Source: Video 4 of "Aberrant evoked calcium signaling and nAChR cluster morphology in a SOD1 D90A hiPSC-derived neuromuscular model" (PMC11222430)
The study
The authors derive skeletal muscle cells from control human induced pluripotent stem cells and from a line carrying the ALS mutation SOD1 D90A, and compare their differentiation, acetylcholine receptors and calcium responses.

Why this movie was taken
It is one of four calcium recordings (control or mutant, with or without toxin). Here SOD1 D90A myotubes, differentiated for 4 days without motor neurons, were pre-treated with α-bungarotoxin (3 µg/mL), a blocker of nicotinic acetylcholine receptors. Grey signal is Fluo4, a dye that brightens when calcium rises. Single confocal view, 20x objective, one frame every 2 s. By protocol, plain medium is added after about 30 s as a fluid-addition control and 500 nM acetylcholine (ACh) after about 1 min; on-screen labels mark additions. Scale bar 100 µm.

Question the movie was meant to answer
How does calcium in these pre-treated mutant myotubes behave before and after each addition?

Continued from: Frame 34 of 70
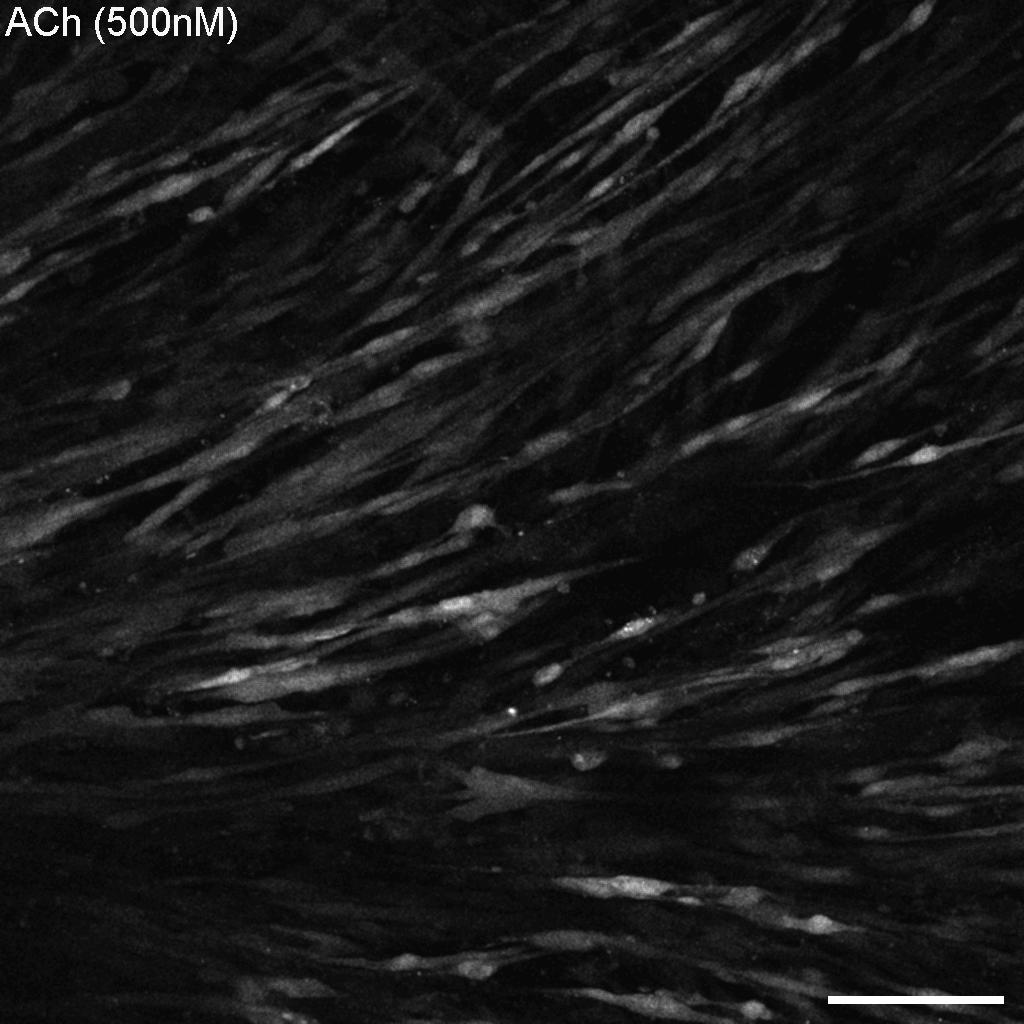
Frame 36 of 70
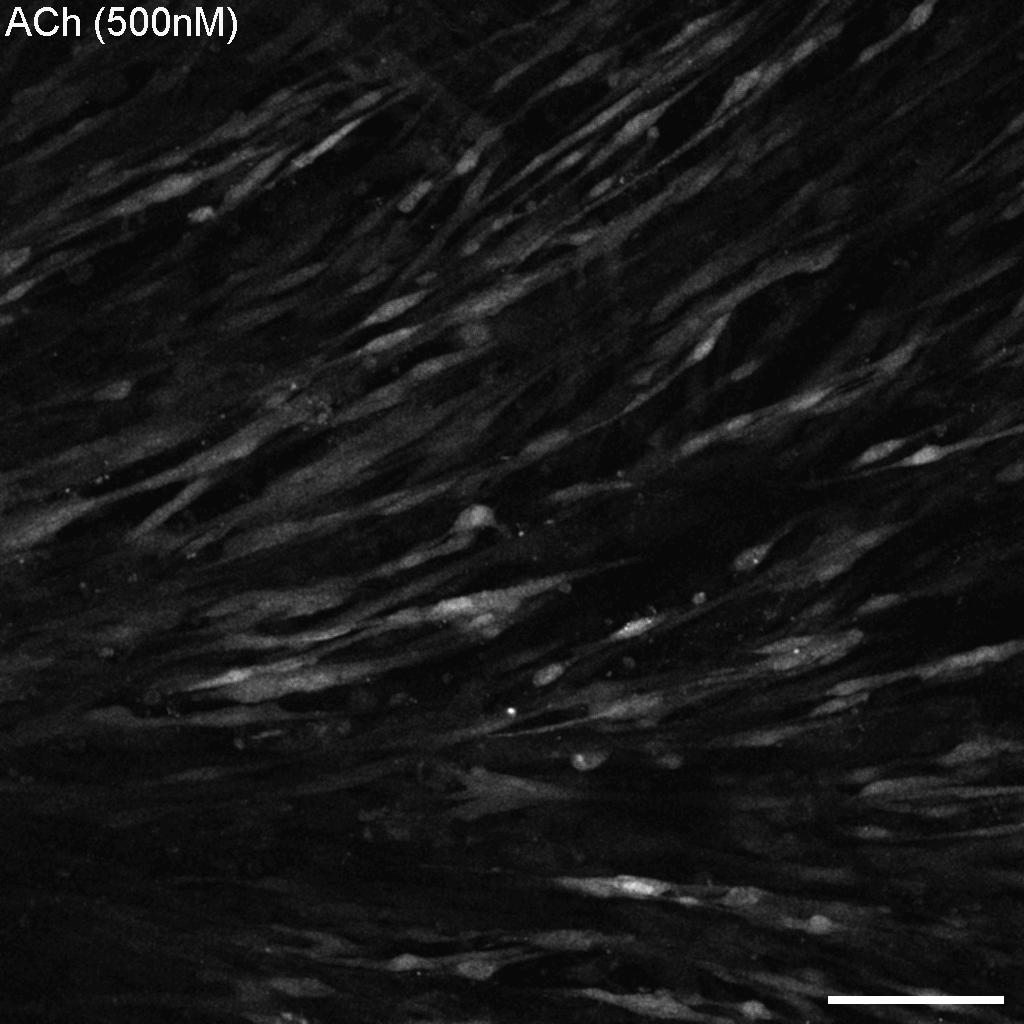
Between 66 and 70 s two behaviours separate in the mutant culture. Most myotubes keep lowering cytosolic calcium smoothly, with ACh presumably still in the medium: Fluo4 dims in the broad central myotubes and the forked cell below them, and the average responding cell is at about 60% of its peak rise. This slow, shared decline fits SERCA and membrane pumps working against some continuing release or entry.

A minority instead release calcium again, each on its own schedule. The small cell left of center, bright at 66 s, loses most of its signal by 68 s and starts to recover by 70 s, and the oblong cell in the upper field rises again at 68 s after its early fall. About one sampled cell in twenty makes such an upward jump in this interval, against one or two in a hundred over comparable times before ACh. Neighbours fire out of step and fixed particles do not flicker, so a focus shift does not explain it.

No second synchronous rise appears, yet the agonist period is clearly re-exciting single cells. A modest lasting depolarization through residual receptors could set off repeated action potentials; oscillating IP3-receptor release is an alternative that this dye cannot exclude.

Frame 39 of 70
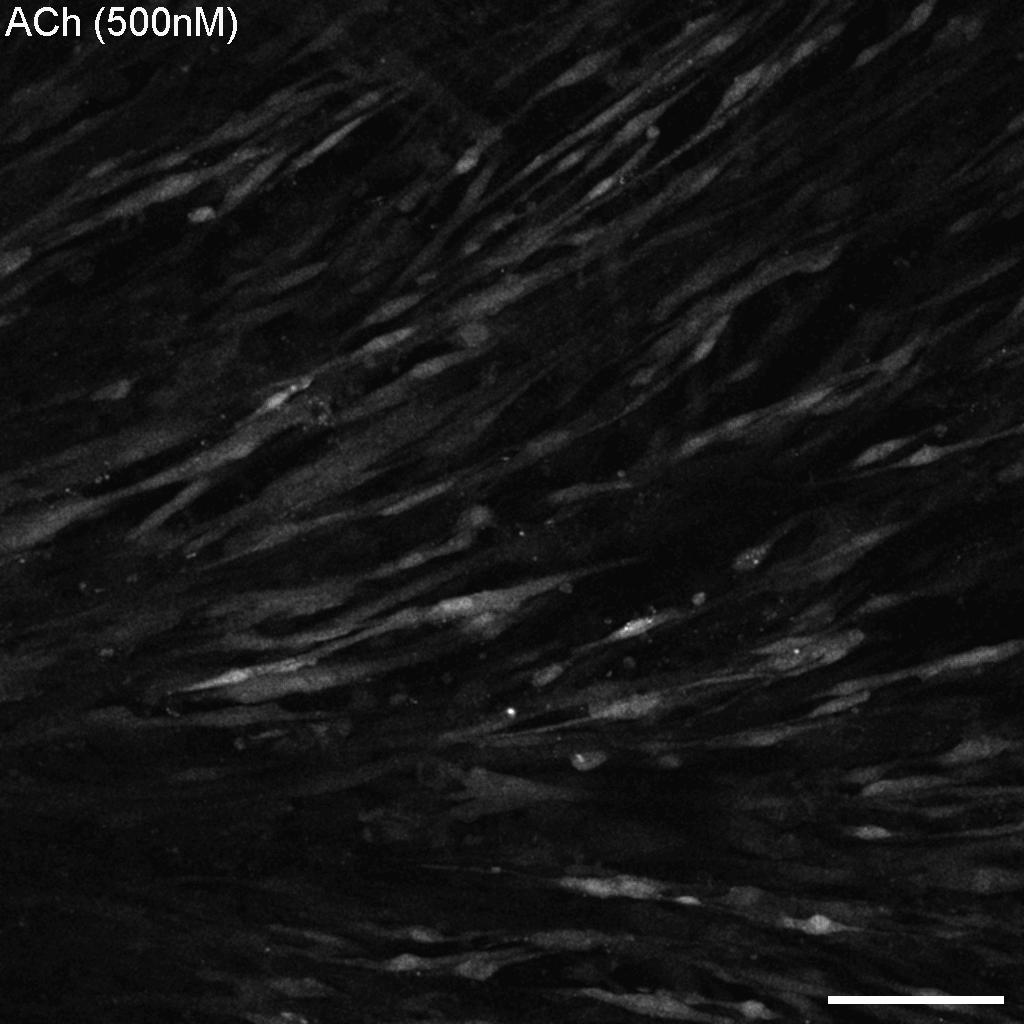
Separate, repeated firing is spreading through the mutant culture between 70 and 76 s, while most myotubes continue their slow return toward rest. The lower-field myotube, still strongly raised at 70 s, loses most of its signal by 72 s, is near rest at 74 s and rises again at 76 s. The small cell left of center is bright at 72 s, halved at 74 s and bright again at 76 s. The rounded cell just above the central myotubes likewise fades and partly returns. About one sampled cell in ten jumps upward in this interval, out of step with its neighbours, so these are calcium transients within single cells, probably bursts of action potentials releasing stored calcium that SERCA clears within seconds.

Other cells do not oscillate. The spindle-shaped cell at the right, the broad central myotubes and the forked cell below them only dim, more slowly than before, as expected if residual release or entry nearly balances removal.

A third group appears. Three pale, broad cells near the lower edge, the right edge and the top right, which barely responded to ACh, rise abruptly one after another between 70 and 74 s and stay raised. Their insensitivity to ACh and slow course suggest unfused or non-muscle cells using another route, such as IP3-receptor release.

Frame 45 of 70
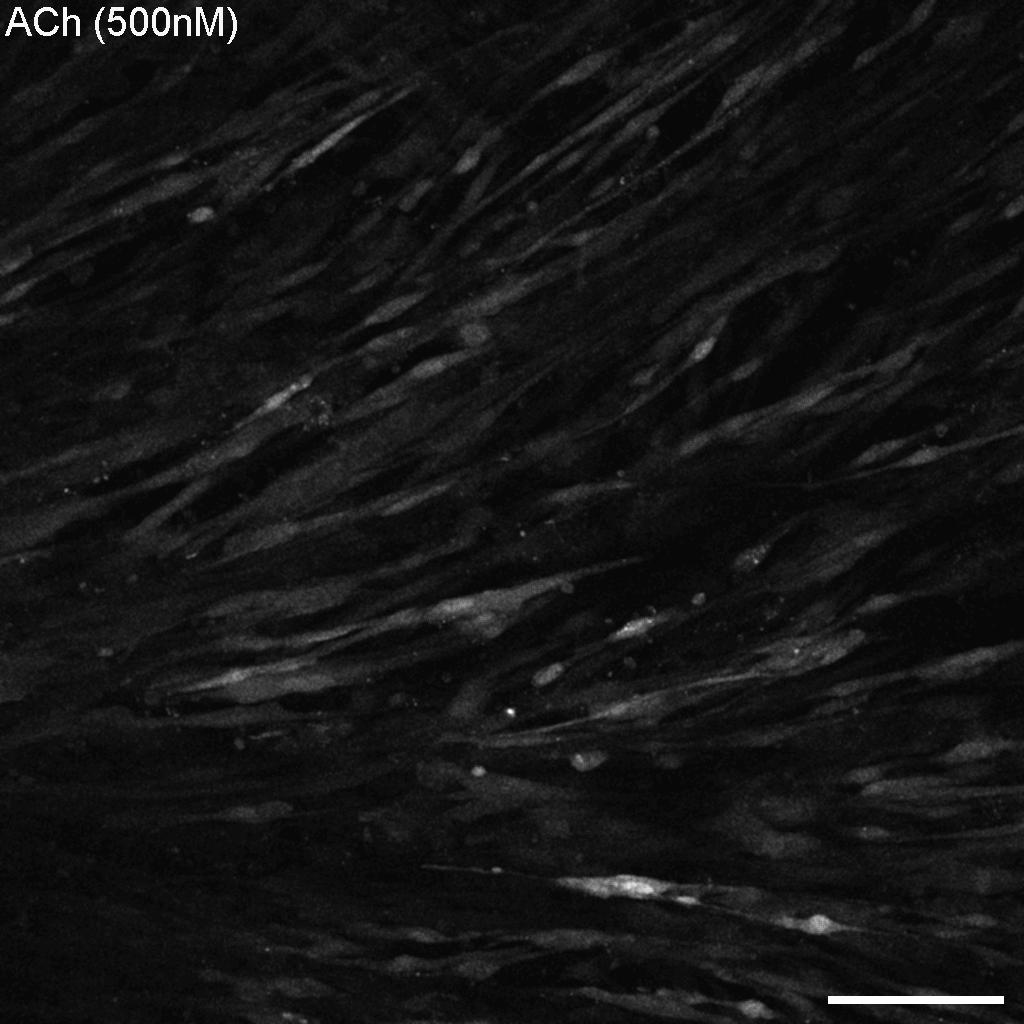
Between 76 and 88 s asynchronous calcium firing is established in the mutant culture. About one sampled cell in five makes at least one sharp upward jump, typically completed within one 2 s frame and often followed by a fall within 2–6 s. The lower-field myotube drops at 78 s, rises at 80 s, falls by 86 s and is brightest at 88 s. A thin cell with a long process lies against it and brightens and dims on its own timing, so the process appears when that cell's calcium rises. Most upward jumps start well above rest, so these cells ride on incomplete recovery. Repeated action potentials driven by a modest lasting depolarization would explain this, though it is not shown directly.

The remaining myotubes, including the broad central ones, change little: non-firing responders settle at a little over a third of their peak rise.

The pale, ACh-insensitive cells add slower events. The broad cell in the lower right that fired spontaneously at 18 s rises again from about 82 s, peaks at 84 s and fades over the next several seconds, and a second pale cell about 100 µm away rises from 80–82 s. The first cell's course is nearly the same as before ACh, so this slow activity probably runs independently of the agonist.

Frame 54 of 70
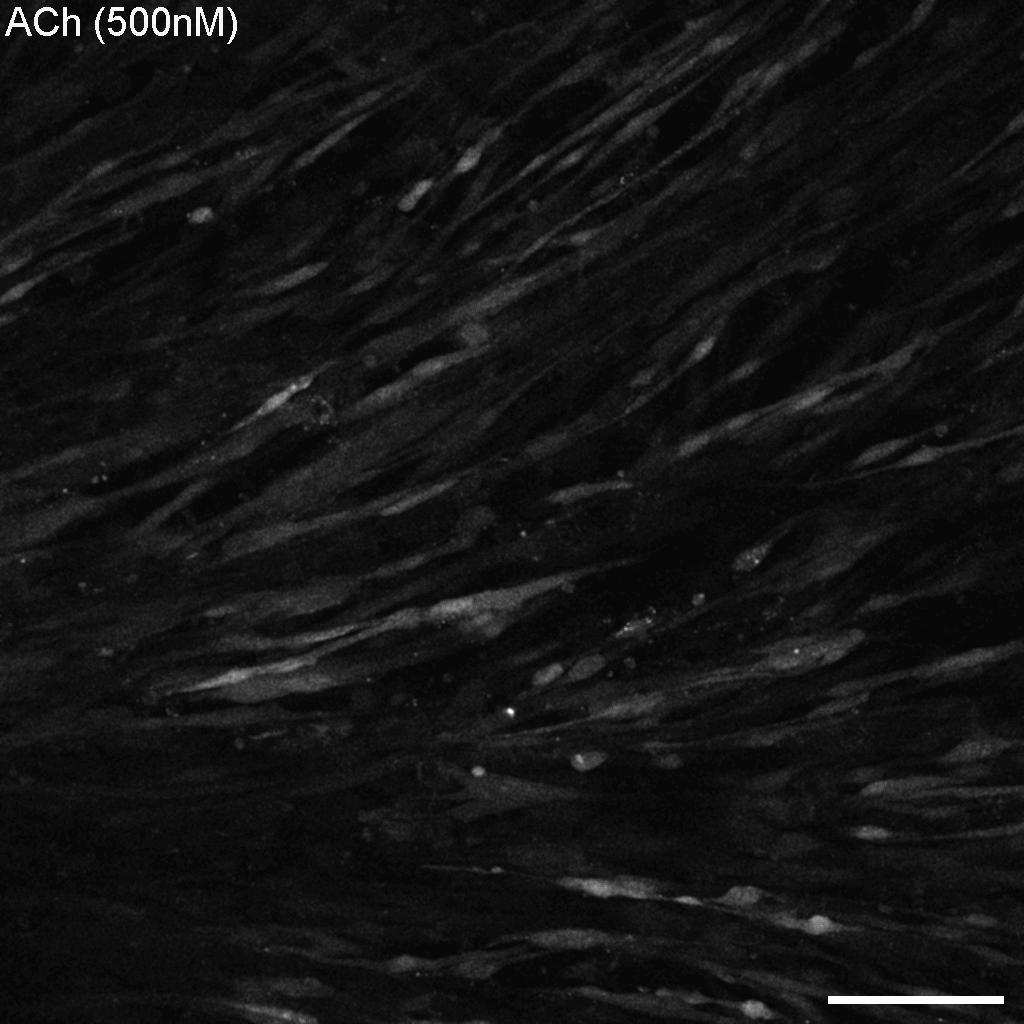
The mutant culture continues to fire cell by cell between 88 and 106 s, against a steady background. The lower-field myotube falls near rest at 92–96 s, fires at 98 s, drops, and fires again at 104 s. The rounded cell just above the central myotubes is near rest at 88 s, lights up by 92 s and fades by 98 s, along its stalk as well as its body. The compact cell beside the lower-field myotube fluctuates while staying well raised, and the speckled small cell right of center rises and falls repeatedly. Nearby particles hold their brightness, so these are repeated calcium transients and not focus changes. About one sampled cell in five jumps upward in this interval, with no common rhythm.

Non-firing responders, including the central myotubes, hold at about a third of their peak rise, so residual entry or release probably nearly balances SERCA and pump removal.

The slow, ACh-insensitive group also continues. The narrow cell that rose at 36 s rises again from 94 s, and the small oval cell right of center that rose at 38 s climbs again from about 100 s and peaks at 104–106 s. Each fired about a minute earlier, before ACh, which suggests a slow intrinsic cycle rather than a response to the agonist.

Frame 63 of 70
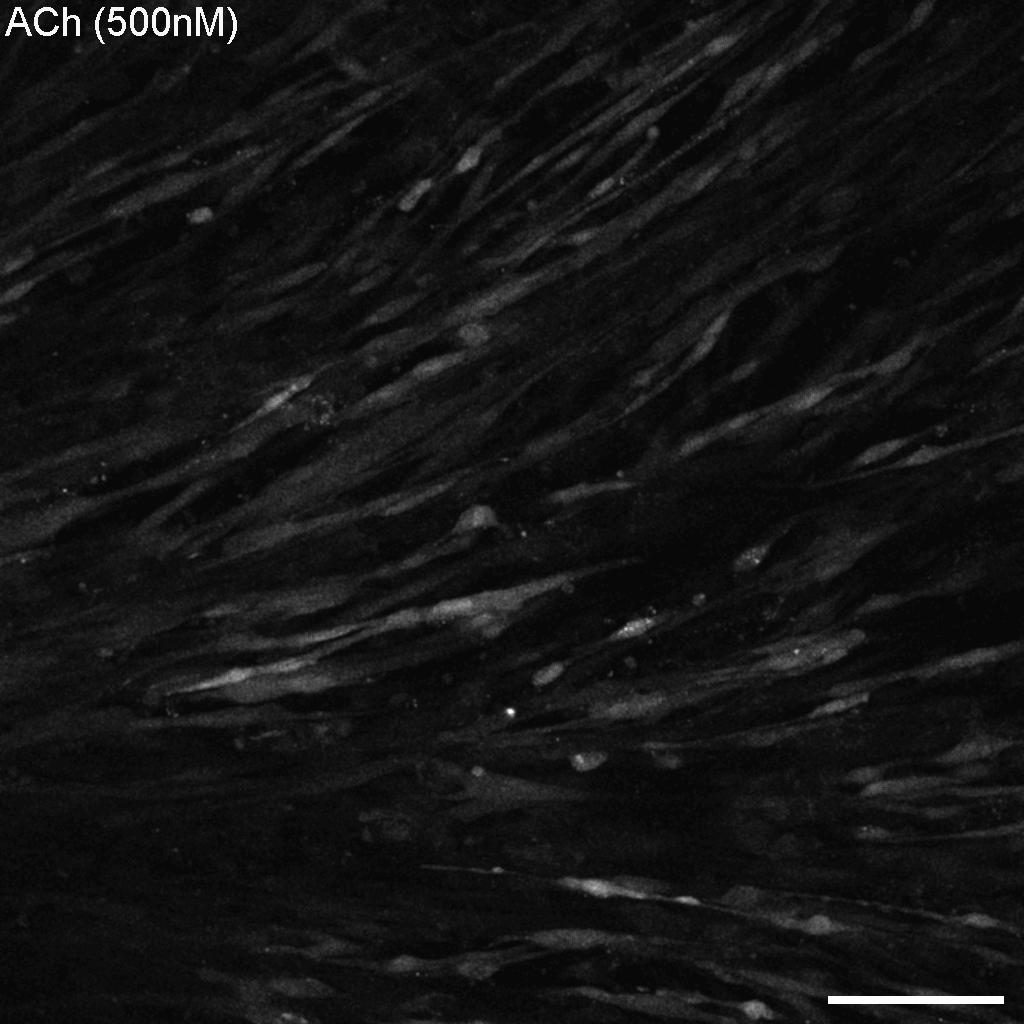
Asynchronous firing persists in the mutant culture between 106 and 124 s, with no second shared calcium rise. The lower-field myotube fires near 108 s, falls close to rest by 114 s, and fires again at 116 and 122 s. The rounded cell above the central myotubes lights at 108, 112 and 124 s, nearly vanishing between. The speckled small cell peaks at 112 s, falls to a third by 116 s and recovers by 122 s. About one sampled cell in five again jumps upward, with gaps of only a few seconds, and the cells keep their own timing. The rate is close to that of the previous half minute, so neither store depletion nor receptor desensitization has silenced these cells; both may still limit the non-firing majority.

The broad central myotubes barely change, holding about a third of their peak rise or more, so residual release and entry probably nearly balance removal by SERCA and membrane pumps.

The small oval cell that rose from about 100 s dims steadily after 106 s and is at rest by about 114–116 s. That one-way, roughly 10 s decline repeats its event at 38 s and contrasts with the fast firing around it, so the two kinds of activity probably use different release mechanisms.

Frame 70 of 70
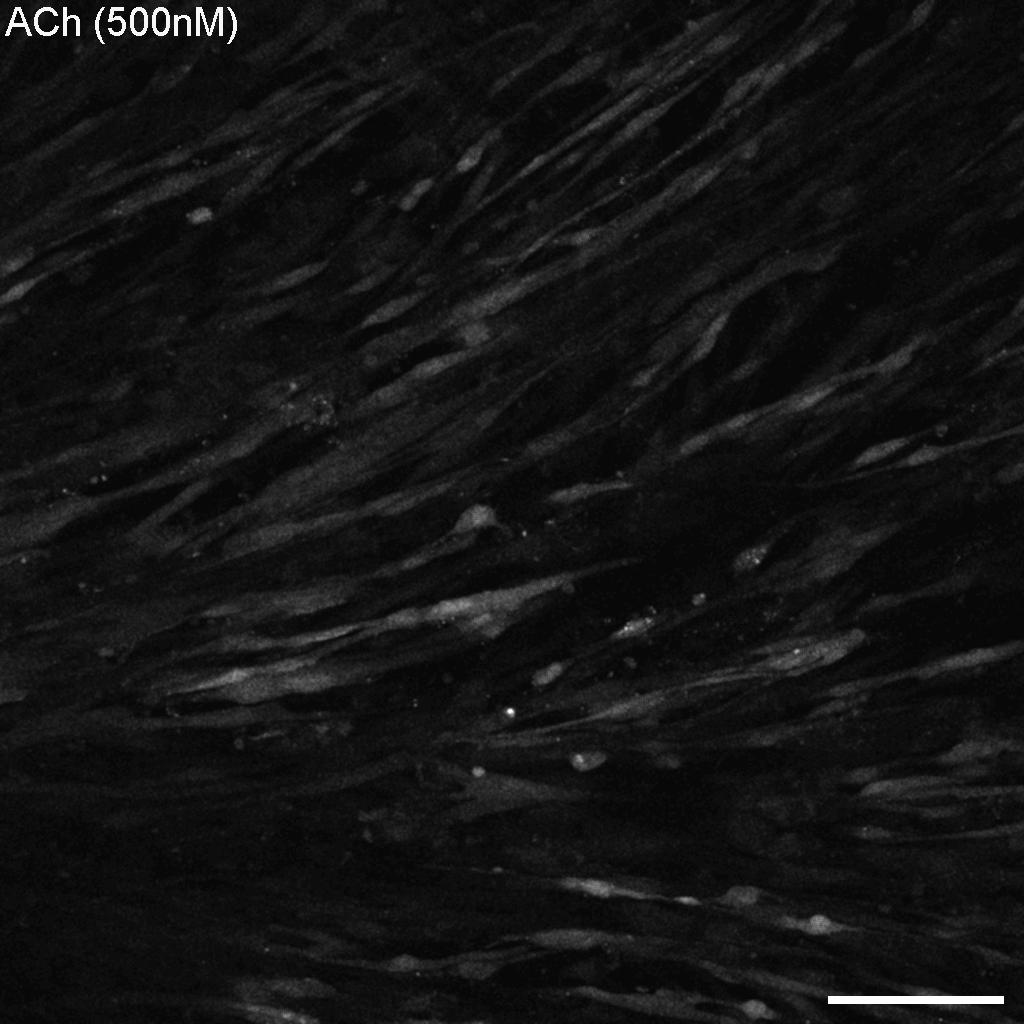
The mutant culture ends still firing asynchronously. Between 124 and 138 s about one sampled cell in five jumps upward again, and the lower-field myotube dims, fires at 128 and 134 s and dims between. The thin cell against it fires out of step, so its process brightens and fades; the slender cell left of center and the rounded cell above the central myotubes also fire again. Fixed particles keep their brightness, so shifting focus cannot explain this.

Most other myotubes hold steady at about a third of their peak rise. The round body at the tip of the broad central myotube has moved back only about half of its 7 µm displacement, so that cell may still be partly contracted, in line with its raised calcium.

Across the recording, medium recruited no population response, whereas ACh was followed by one near-synchronous rise, a slow decline and lasting single-cell firing. The toxin therefore did not silence these cells, but it may have changed how they respond: in the companion recording of untreated mutant cells, calcium falls smoothly after ACh, with almost no repeated firing. A plausible reading is that a few unblocked receptors depolarize cells just enough to fire repeatedly, whereas full activation holds them too depolarized to do so.

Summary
In these SOD1 D90A muscle cells, ACh should depolarize the membrane through nicotinic receptors, trigger ryanodine-receptor release, and leave SERCA and membrane pumps to clear the calcium; α-bungarotoxin should block the first step. From 0 to 58 s the population stayed near rest, with scattered single-cell events lasting from 2 s to over 20 s. Medium, labelled from 28 s, recruited no shared response. The ACh label appeared at 58 s. By 60 s most visible cells in the middle and lower field had raised calcium, and by 62 s the upper field had too, an offset probably due to ACh arriving mid-scan. At least one broad myotube appeared to shorten, by about 7 µm at its tip. The average rise fell to about half by 76 s and levelled off near a third from about 90 s. From 64–70 s onward, cells began to fire separately; from 78 s to the end about one sampled cell in five fired repeatedly, out of step with its neighbours. No second shared rise occurred.

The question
Before ACh, calcium activity was sparse and unsynchronized. Medium caused no population rise (frames 15–29), while ACh was followed by a near-synchronous, culture-wide rise (frames 31–32), partial recovery and lasting asynchronous firing (frames 33–70). The pre-treated mutant cells clearly still responded. The companion recordings add a comparison of one field each. Untreated mutant cells also rise together, more in absolute Fluo4 signal but not relative to their brighter rest, then decline smoothly: three or more sharp upward jumps late in the recording were found in none of 241 sampled cells, against 55 of 261 here. Toxin-treated control cells fire repeatedly too (28 of 232), untreated controls do not (0 of 273), so repeated firing goes with the toxin rather than the genotype. Fixed particles kept their brightness, so focus cannot explain it. Residual nicotinic receptors are the likeliest route: in other human myotubes, cholinergic calcium rises depend on nicotinic receptors, depolarization and voltage-gated channels, mainly T-type [PMC13264364]. Muscarinic signalling was not tested, and one field cannot show reproducibility.

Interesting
First, toxin-treated cells fire repeatedly after ACh. Partial block may leave a modest depolarization that drives repeated action potentials, whereas full activation may inactivate sodium channels and hold calcium up. I am confident of the firing, less so of the cause. Test with graded toxin doses, tetrodotoxin, atropine and tubocurarine, with faster imaging and membrane-voltage recording.

Second, some pale cells hardly respond to ACh but show slow events before and after it; five fired twice, about a minute apart. They may be unfused or non-muscle cells using IP3-receptor release. The repeats are clear, the identity uncertain. Test with IP3-receptor inhibitors, then stain the same cells for myosin heavy chain, myogenin and desmin.

Third, calcium stayed raised for over 70 s after the peak in most responders, and the broad myotube had relaxed only halfway. Store-operated entry or slow clearance could sustain this. I am fairly sure of the persistence. Test with ACh washout, calcium-free medium and store-operated channel blockers, using a ratiometric sensor.

